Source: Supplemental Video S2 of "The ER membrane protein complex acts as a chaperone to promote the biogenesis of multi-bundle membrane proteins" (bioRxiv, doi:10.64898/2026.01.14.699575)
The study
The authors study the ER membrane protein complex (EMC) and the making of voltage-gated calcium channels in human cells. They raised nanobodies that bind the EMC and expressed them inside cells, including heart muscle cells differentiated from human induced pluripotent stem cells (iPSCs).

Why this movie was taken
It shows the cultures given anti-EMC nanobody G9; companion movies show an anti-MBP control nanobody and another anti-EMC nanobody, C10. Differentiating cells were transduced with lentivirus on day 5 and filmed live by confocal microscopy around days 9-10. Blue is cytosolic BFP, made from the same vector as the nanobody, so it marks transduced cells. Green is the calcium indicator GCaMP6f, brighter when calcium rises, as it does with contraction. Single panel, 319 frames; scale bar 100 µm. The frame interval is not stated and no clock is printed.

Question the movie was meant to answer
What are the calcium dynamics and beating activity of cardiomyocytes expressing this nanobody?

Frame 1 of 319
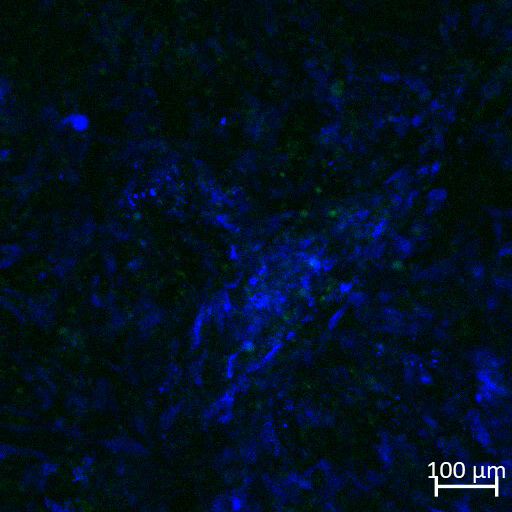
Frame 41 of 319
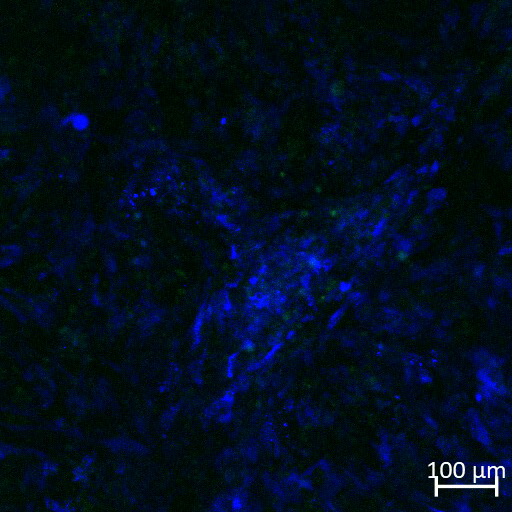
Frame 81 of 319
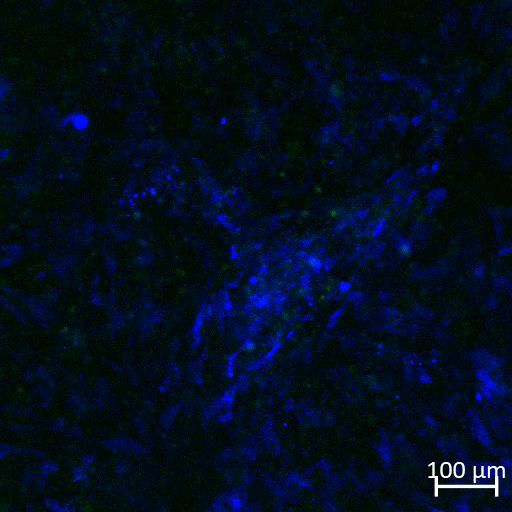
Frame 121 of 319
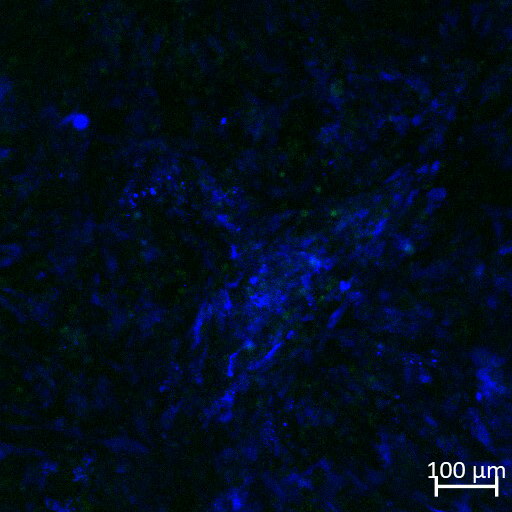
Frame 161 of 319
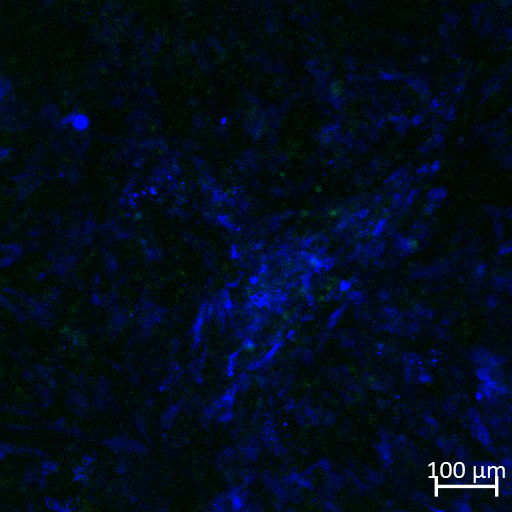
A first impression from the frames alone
A lone fast-firing cell in an otherwise unexcited culture, with its rate dropping by about half after a pause. My notes count about 11, 8, 9 and 9 GCaMP6f flashes in the first four intervals and about 5, 5-6, 5 and 5 in the last four. Nearly every flash lasts one frame, and no neighbour follows. The drop looks more like a step than a gradual fade, and it follows a pause at about frames 143-158. The one-frame duration resembles the anti-MBP culture, so this is probably a cardiomyocyte with working excitation. Its weak BFP suggests it carries little G9 and could act as an internal control. The step could be true slowing of a pacemaking cell, alternate beats failing, light damage, or flashes missed because they last about as long as one frame. One cell cannot establish a BFP dependence.

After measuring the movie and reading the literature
One unmarked cell keeps flashing, then slows
In one film of a heart-cell culture treated to block calcium-channel assembly, a single small cell with almost no treatment marker gives 59 irregular calcium flashes, about half as often later on, but nothing shows that it is a heart cell, that it lacks the treatment, or why it slows.

The tests that would identify this cell, stains for troponin and nanobody, nifedipine and faster filming, cannot be run from these files. Everything below concerns one cell in one movie.

A small cell at the bottom edge of the G9 field really does flash throughout, and later flashes are about half as frequent. I count 59 peaks, 11, 10, 9, 9, 5, 5, 5, 5 per eighth; 44 of 56 runs last one frame. The change point is frame 143 at four of four thresholds, shuffle p 0.004 or less; the same procedure finds a significant change in 0 of 8 control regions. Bleaching and drift do not explain it. A step beats a ramp only modestly, and the pause is no longer than later gaps.

Three descriptions need changing. Blue is near the field's 5th-10th percentile, so the marker is essentially undetected. Most of the cell is in view. The culture is not silent: slower rises are common, although this is the only persistent fast firer a detector sensitive to 20% of its amplitude finds.

Control S1 cuts both ways. Its flashes are also mostly one frame long, but it has a sharp rhythm in 6 of 6 regions tested, whereas this cell has none in 5 of 5 segments. S1 tissue moves 0.4-2 px with flashes; texture beside this cell moves 0.016 px or less, no more than chance suggests. Brief flashes therefore do not establish a working cardiomyocyte. An uncoupled or immature one is the simplest guess; another excitable cell is the main rival.

Undersampling hides the true rate, but constant-rate simulations seldom halve the count. All 8 S1 regions also fire slightly less later, by 3-26% in rate ratio, so mild general slowing or light damage stays possible, as does ordinary variation.

The internal-control idea is weak. Firing pixels are blue-dim in S1 too, with a control nanobody. In C10 movie S3, two of six traced sites fire above the median blue and two near the floor. In S2, 10 of 75 candidate active sites are blue-dim, fewer than the 15 expected, though most are slow.

Fig. 4 plots about 15% of G9 cells still beating, measured on BFP-positive cells only, so this cell was probably omitted. The nearest work, PMC3069979, shows rhythmic nifedipine-sensitive transients in single hiPSC-cardiomyocytes. What is left as new is one unidentified irregular cell with a lower later rate: real, but of low interest.

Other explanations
1. Untransduced cell acting as internal control for G9 (about 0.3, untested; 1 cell). Against using blue as evidence: in control S1, firing pixels are dimmer in blue (median 24.5) than non-firing ones (33.5) without an EMC inhibitor (pixels not independent). In S3, 2 of 6 traced sites fire above the median blue, although overlapping cells cannot be excluded. In S2 itself, only 10 of 75 candidate sites of any activity lie below the 20th blue percentile, against 15 expected by area, and 39 lie above the median; these are mostly slow events, so they may be another kind of activity. For it: the one persistent fast firer is at the floor, and 2 of 6 S3 sites are too. 
2. Frame sampling alone causes the halving (about 0.05): constant-rate simulations give it in at most 0.6% of runs. But aliasing is real, so true rate and duration are unknown. 
3. Alternate-beat failure: not supported; no base period, and later intervals range from 2 to 17 frames. 
4. Light damage (about 0.25): not excluded. All 8 S1 regions also fire slightly less after frame 143 (ratios 1.03-1.26), which may be aliasing or mild general slowing; none approaches the 2.2-fold fall here, and flash height does not fade steadily. 
5. Ordinary slow variation in an irregular cell (about 0.4): one fall in one recording cannot separate this from a lasting switch. 
6. Other excitable cell type (about 0.3): no marker either way. 
7. Noise, drift, bleaching or duplicate frames: excluded as the source of the flashes or the halving.

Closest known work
Nearest: PMC3069979 (opened at matching passages): spontaneous whole-cell transients in single hiPSC cardiomyocytes, rhythmic in all 96 cells and abolished by nifedipine. Same: lone-cell transients. Different: here irregular, unidentified, drug-untested, in an anti-EMC culture. What is left as new is only one irregular cell with a lower later rate. 
Source preprint (PMC12871136, read by DOI): same culture; residual beating plotted by group. 
PMC5059139 (opened at matching passages): lone asynchronous oscillations before beating in mouse cardiac crescent, nifedipine-insensitive. Same: isolation, no visible contraction. Different: slow, under 3 per minute; the time scale here is unknown. 
PMC6773847 (opened at matching passages): beat rate variability in stem-cell cardiomyocytes, measured in embryoid bodies rather than a lone cell. 
PMC3984432 (opened at matching passages): video analysis of single hiPSC cardiomyocyte beating; passages seen give nothing on slowing.

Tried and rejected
Bleaching or loss of flash height as cause of the lower count (rejected). Drift out of field (rejected). Aliasing alone (at most 0.6% of constant-rate simulations). A change-point method that finds drops everywhere (0 of 8 S1 regions). Base period or beat skipping (none; S1 is the positive control). Neighbour following (borderline, scattered maxima). Contraction of adjacent texture (about 2 SD after correcting the null; 0.016 px or less). A second persistent fast-firing cell (none above about 20% of this cell's amplitude). Low BFP as evidence of a G9 effect (same bias in S1; not seen across S2 sites).

